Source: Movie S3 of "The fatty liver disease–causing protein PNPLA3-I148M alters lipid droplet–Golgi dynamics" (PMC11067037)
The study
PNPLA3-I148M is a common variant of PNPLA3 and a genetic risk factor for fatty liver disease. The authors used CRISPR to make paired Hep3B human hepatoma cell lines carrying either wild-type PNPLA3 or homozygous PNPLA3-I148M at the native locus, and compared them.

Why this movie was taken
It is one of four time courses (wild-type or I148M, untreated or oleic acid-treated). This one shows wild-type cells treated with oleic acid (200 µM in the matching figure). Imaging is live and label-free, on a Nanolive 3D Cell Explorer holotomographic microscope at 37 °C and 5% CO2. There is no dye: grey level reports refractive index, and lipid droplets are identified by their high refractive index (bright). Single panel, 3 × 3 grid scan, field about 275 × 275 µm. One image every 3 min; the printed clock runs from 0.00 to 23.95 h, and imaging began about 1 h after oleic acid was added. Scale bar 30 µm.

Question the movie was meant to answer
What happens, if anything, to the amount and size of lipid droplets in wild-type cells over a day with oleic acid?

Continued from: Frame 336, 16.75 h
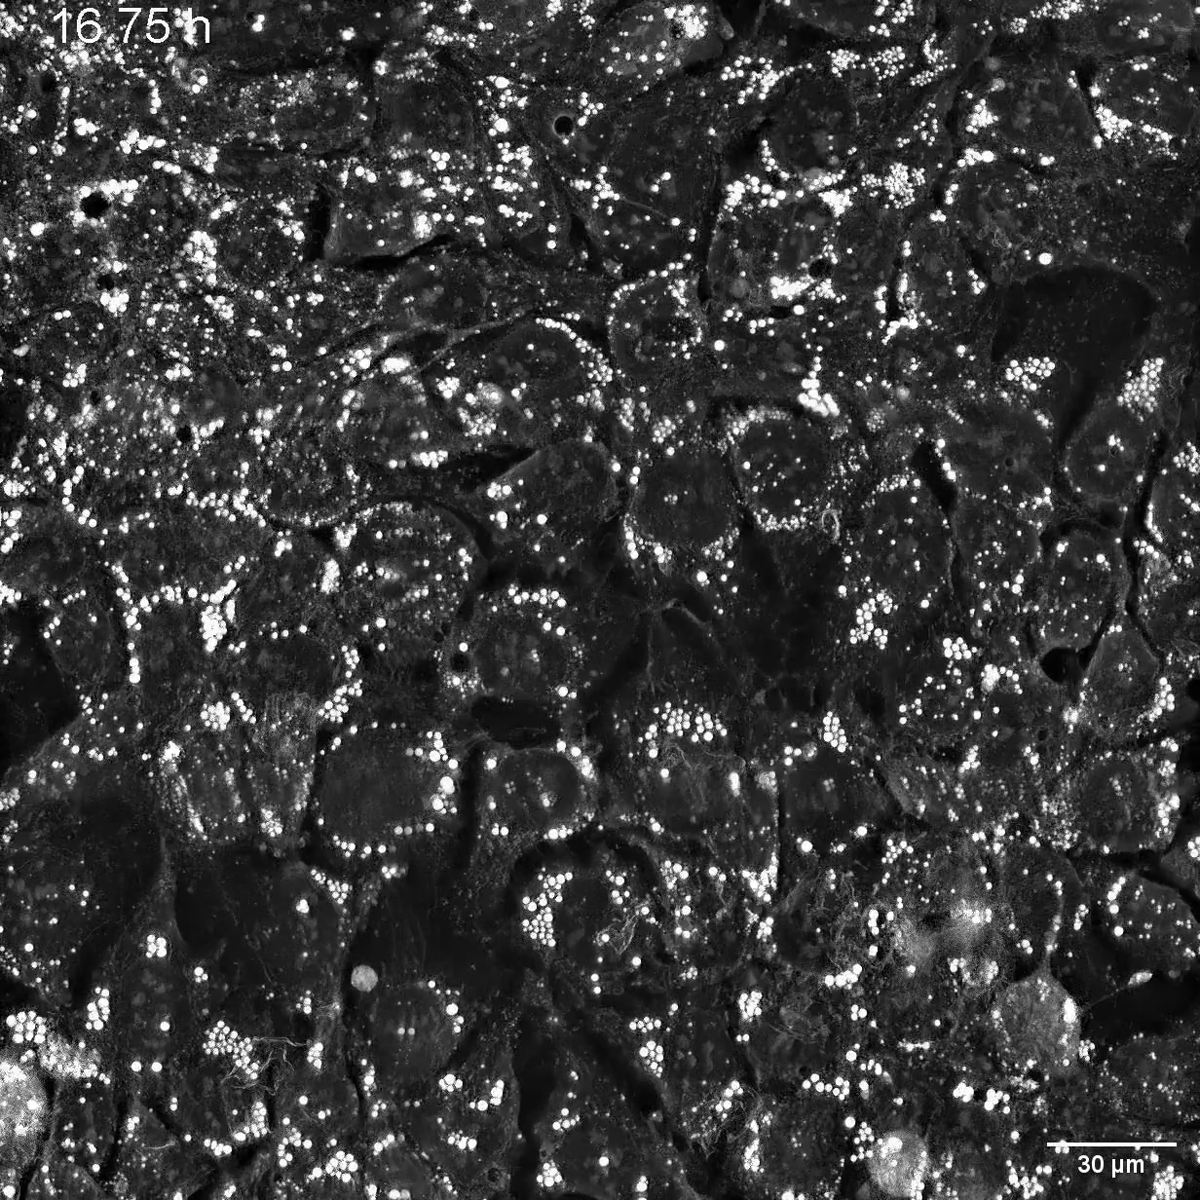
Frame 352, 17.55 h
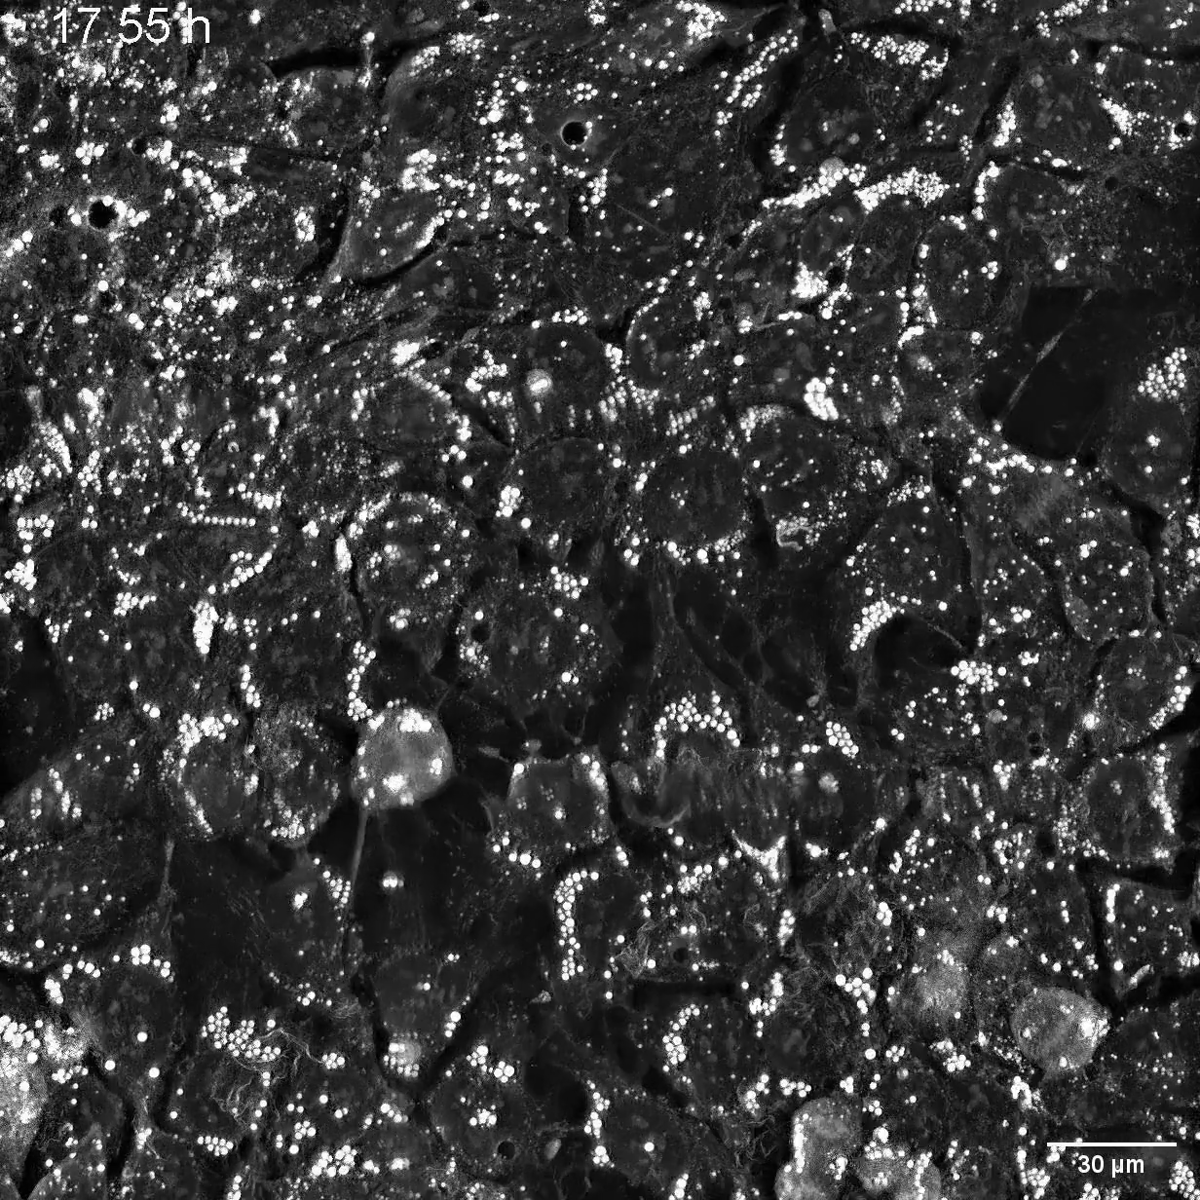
The cells keep moving and dividing with their triglyceride intact. At lower left, the cell beside the recent daughters was still broad at 17.15 h, drew in and gained density by 17.30 h, and was round on a long, thin tether by 17.55 h. This is probably mitotic entry, with actomyosin cortical tension rising as adhesions disassemble; no split is visible yet. Its nuclear ring of droplets crowded into caps without obvious wholesale fusion. The lower-right round cell has stayed dense for about an hour, and by 17.45 h a band crosses its middle with droplets heaped on one side, so it is probably in metaphase. Another cell near the bottom edge has rounded.

The small dense body, about 6 µm wide, moved on toward the bottom by roughly 20 µm and now overlaps a neighbour's droplet cluster. That could be uptake or simply lying on top.

At upper right, the gap reopened as the cell below it drew back, leaving a probable retraction fibre across it. That cell, still flat, lines the gap with droplets and by 17.45 h also shows a band across its clear middle, so it too is probably in mitosis. Droplet number is unchanged, but droplets of 2 µm or more are still increasing, so slow net storage goes on.

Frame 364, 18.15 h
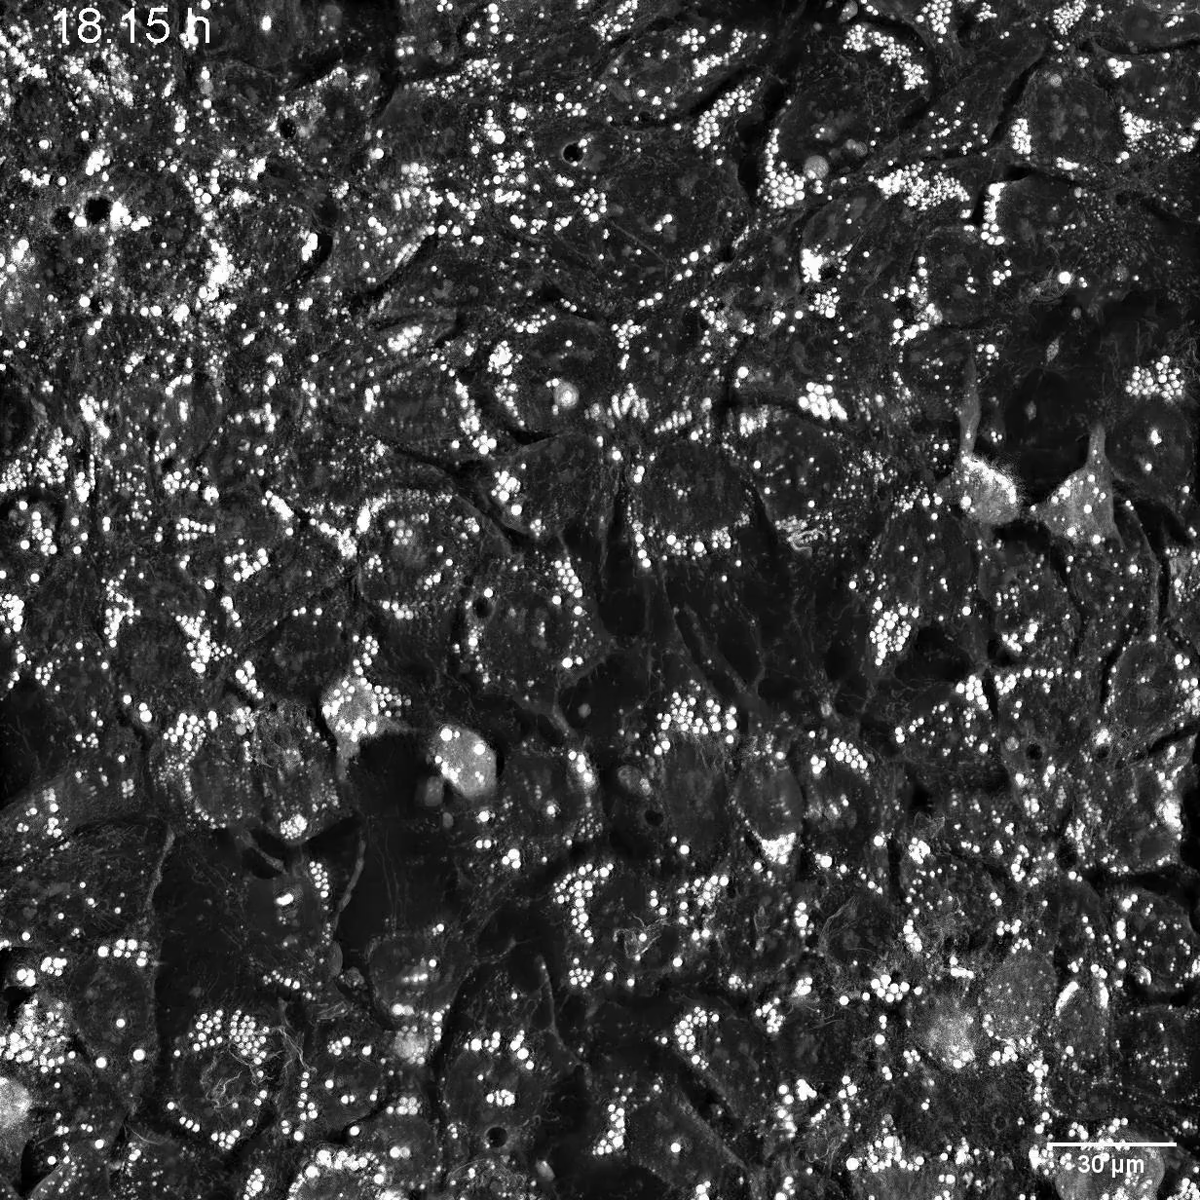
Three cells finish mitosis, and all pass their triglyceride on as separate droplets. In the tethered lower-left cell, droplets cleared from the middle and lined the cortex in two rows by 17.85 h, probably excluded by the spindle. It elongated by 17.95 h, split by 18.05 h, and its daughters then moved apart. One is re-spreading with its droplets; the other is still round and bears small blebs, typical of cortical contractility after cytokinesis. The lower-right cell became two bodies by 17.70–17.75 h that had partly flattened by 18.15 h. The heap of droplets at its side ended up mainly with one daughter, so sharing need not be even.

Below the upper-right gap, the flat cell kept its metaphase-like band until about 17.85 h and gained density without ever fully rounding. It stretched along the gap at 18.05–18.10 h and was two dense, droplet-bearing bodies by 18.15 h, with most of the bright droplet row going to one of them. This is division with incomplete rounding, probably because the cell kept its adhesions.

A straight row of droplets on the left broke up without obvious fusion. Droplets now cover about 11.5% of the field against 10.8% at 17.55 h, so storage has not stopped.

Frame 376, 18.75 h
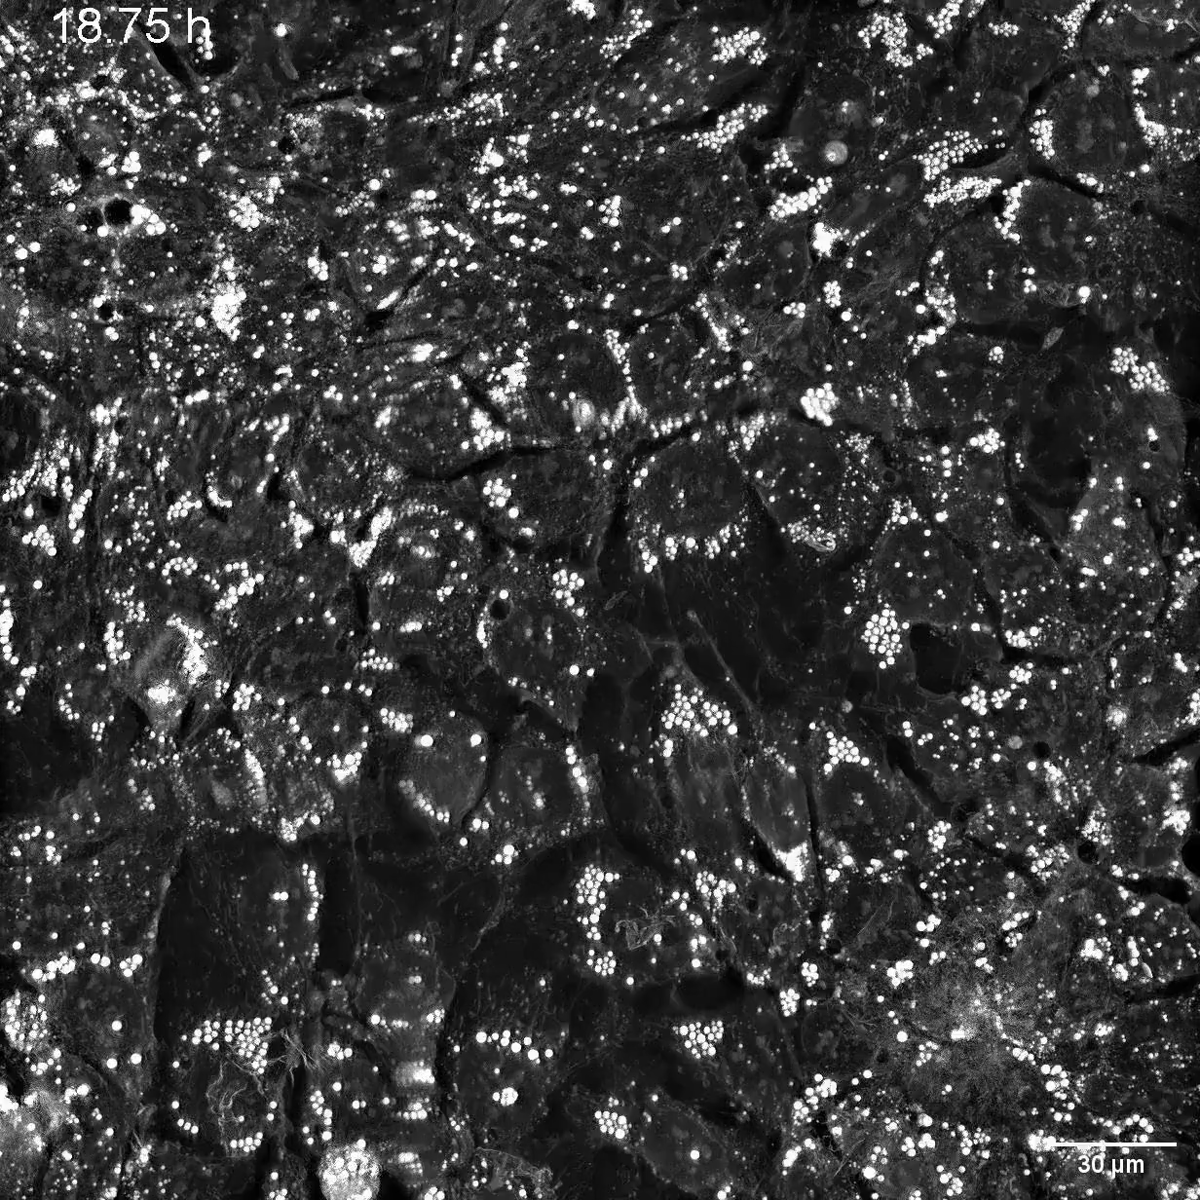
The cells finish one round of divisions and begin others, with their triglyceride still in discrete droplets. At lower left, the more spread daughter lost its density by 18.35 h. Its blebbing sister followed by 18.45 h, so the blebs were transient post-cytokinetic contractility rather than death. Droplets now border the sister's probable nucleus, and thin cytoplasm covers much of the gap. The upper-right daughters also flattened together between 18.25 and 18.55 h, narrowing their gap. A strand joined them from about 18.25 to 18.45 h as they pulled apart, consistent with the last bridge between sisters.

Further left, a flat cell cleared its droplets to an arc along one side by 18.55 h, with a faint diagonal band across its middle. By 18.75 h it is compact and dense with crowded droplets, probably in mitosis; the band could be a metaphase plate, as in the other cells that went on to divide. A droplet-packed cell at the bottom edge has also rounded.

Elsewhere droplets of about 2–2.5 µm regroup without obvious fusion. The total shows no measurable change over this half hour, which is too short to show whether slow storage has paused.

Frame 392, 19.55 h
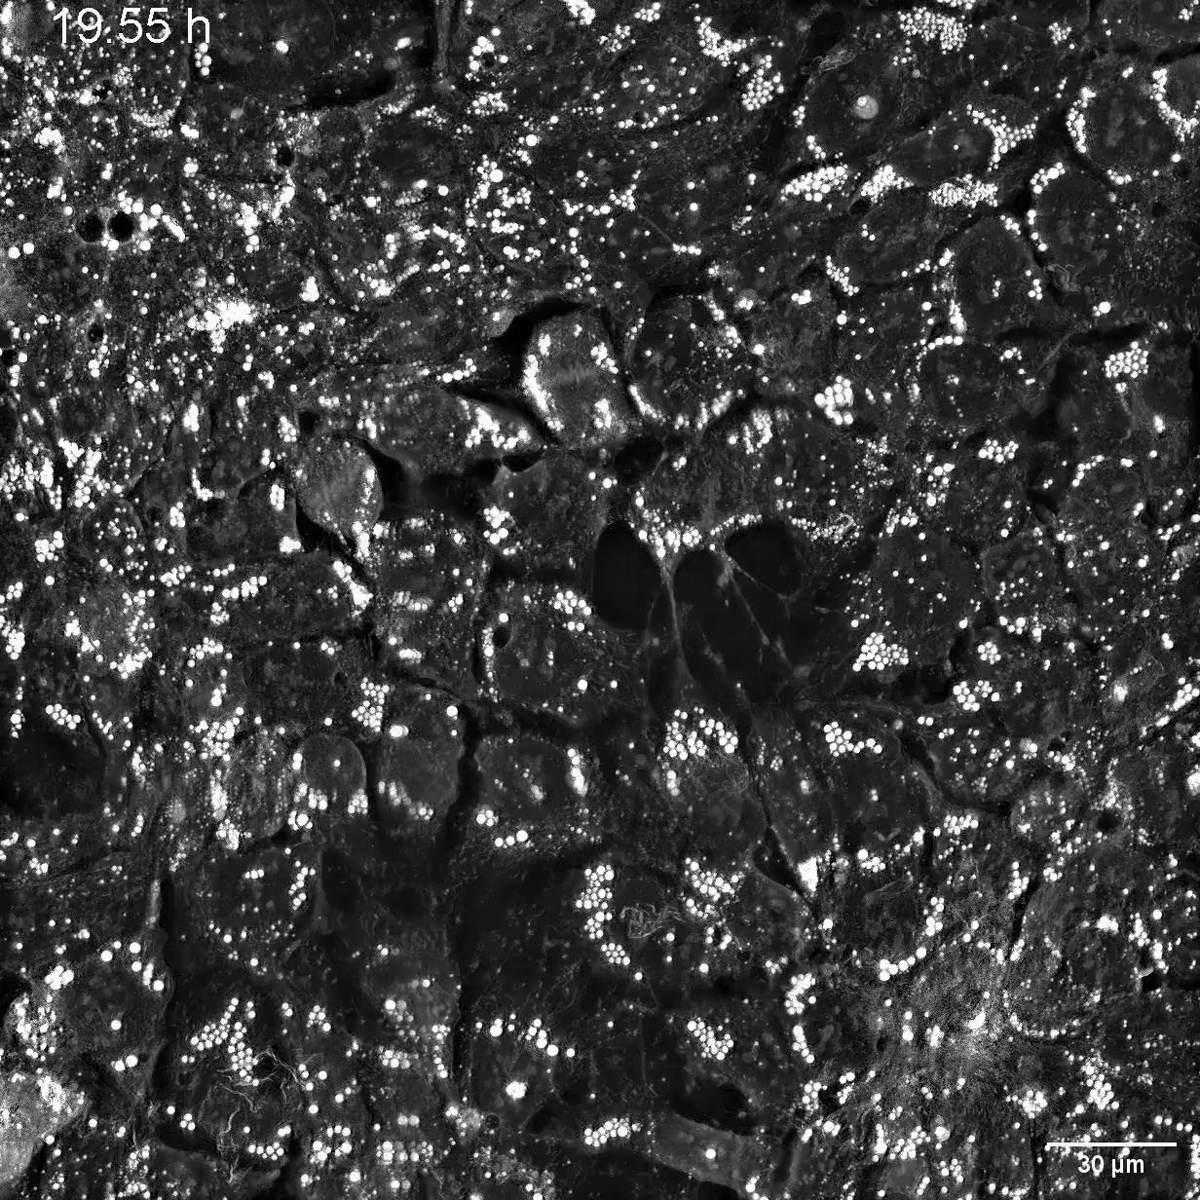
The cells are still cycling with their triglyceride intact. The compact cell on the left was in mitosis: it was dumbbell-shaped by 19.00 h and had become two separate bodies by 19.15 h, both carrying many distinct droplets. The split ran roughly across the earlier diagonal band, which strengthens the metaphase-plate reading. The daughters stayed dense until about 19.30 h, then flattened over the next 15 minutes.

Two cells in the upper centre and centre-left drew in from about 19.15–19.30 h, opening gaps around them. Both are denser by 19.55 h. The upper one has droplets crowded along its margins and a faint band across its clear middle, so it is probably already in metaphase; the other is probably entering mitosis. Neither has split. The rounded bottom-edge cell lost its density, but I can't see a clear division.

Near the centre, the thin cytoplasm opened into smooth-edged holes between 19.40 and 19.55 h, leaving strands between them. Contractile tension probably pulled the thin sheet back between remaining adhesions.

Droplets of 2 µm or more increase slightly over the interval while total number is steady, so storage still runs slightly ahead of lipolysis.

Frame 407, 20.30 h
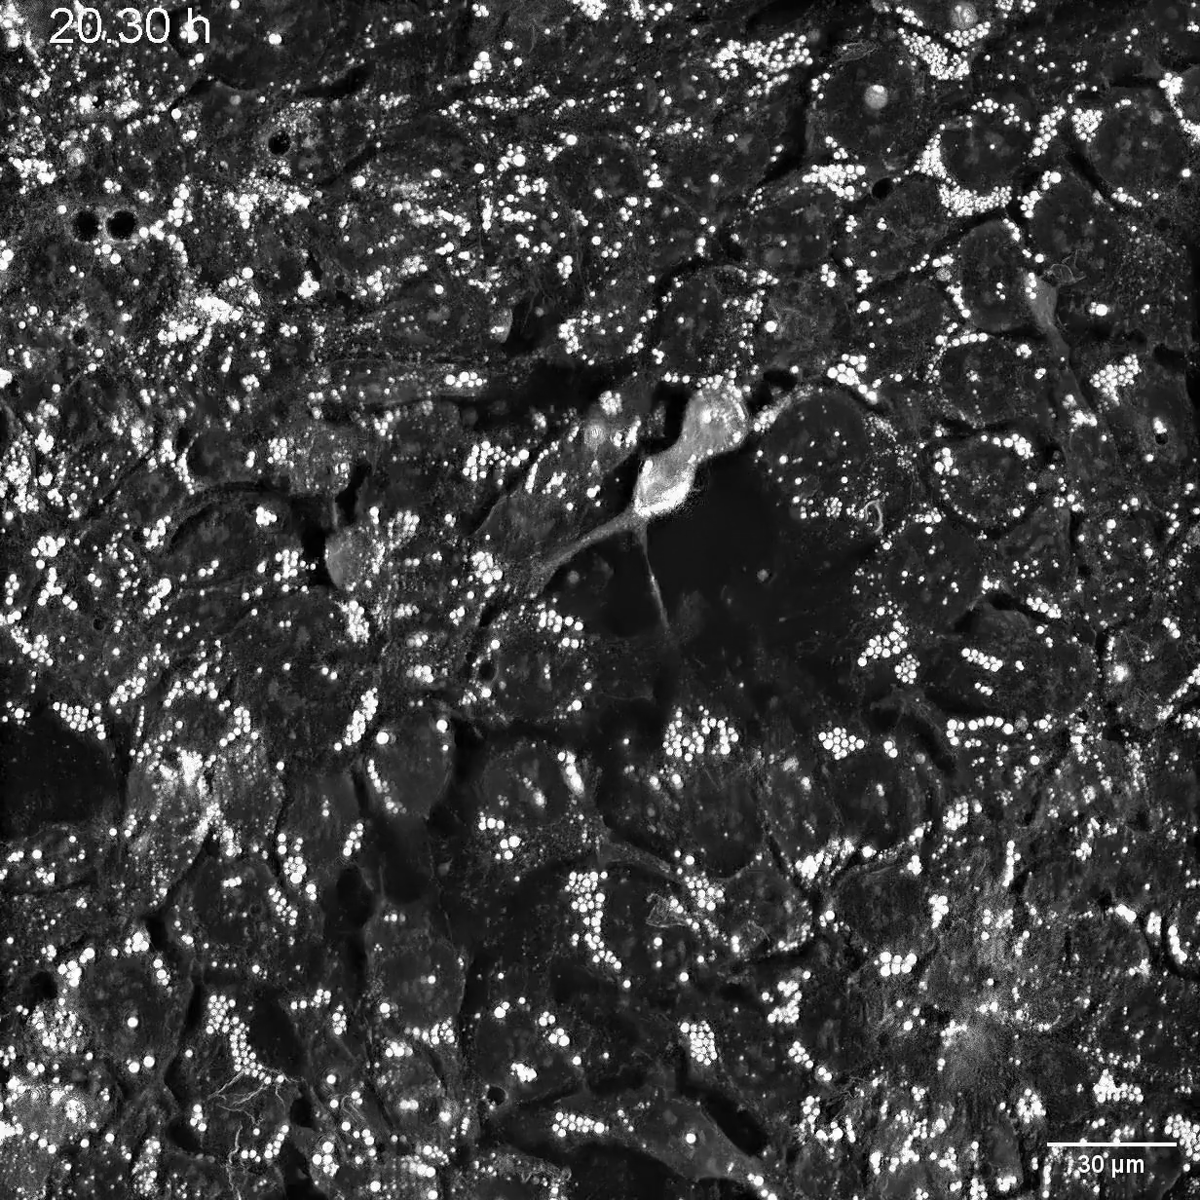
Both cells I suspected of entering mitosis have divided, and a third is following, each carrying its triglyceride as separate droplets. In the upper-centre cell, a dense band, probably the metaphase plate, crossed the droplet-free middle by 19.70 h. The cell then elongated by 19.80 h, was cleaved by 19.90 h, and its daughters flattened between 20.05 and 20.30 h. The centre-left cell stayed round longer, with a similar faint band at 19.90 h, and was pinched at 20.05 h and split by 20.20 h.

The holes near the centre now look less like general sheet tension. The cell above them withdrew and condensed from about 19.70 h as they merged into one gap, so mitotic rounding probably pulled the sheet back, leaving the strands as retraction fibres. That cell is two-lobed at 20.30 h, consistent with cytokinesis while still tethered.

Droplets pack tightly between some upper-right nuclei, which rearrangement could explain. Across the field they now cover about 11.7%, against 11.4% at 19.55 h, and droplet number is still creeping up, so net storage continues slowly through these divisions.

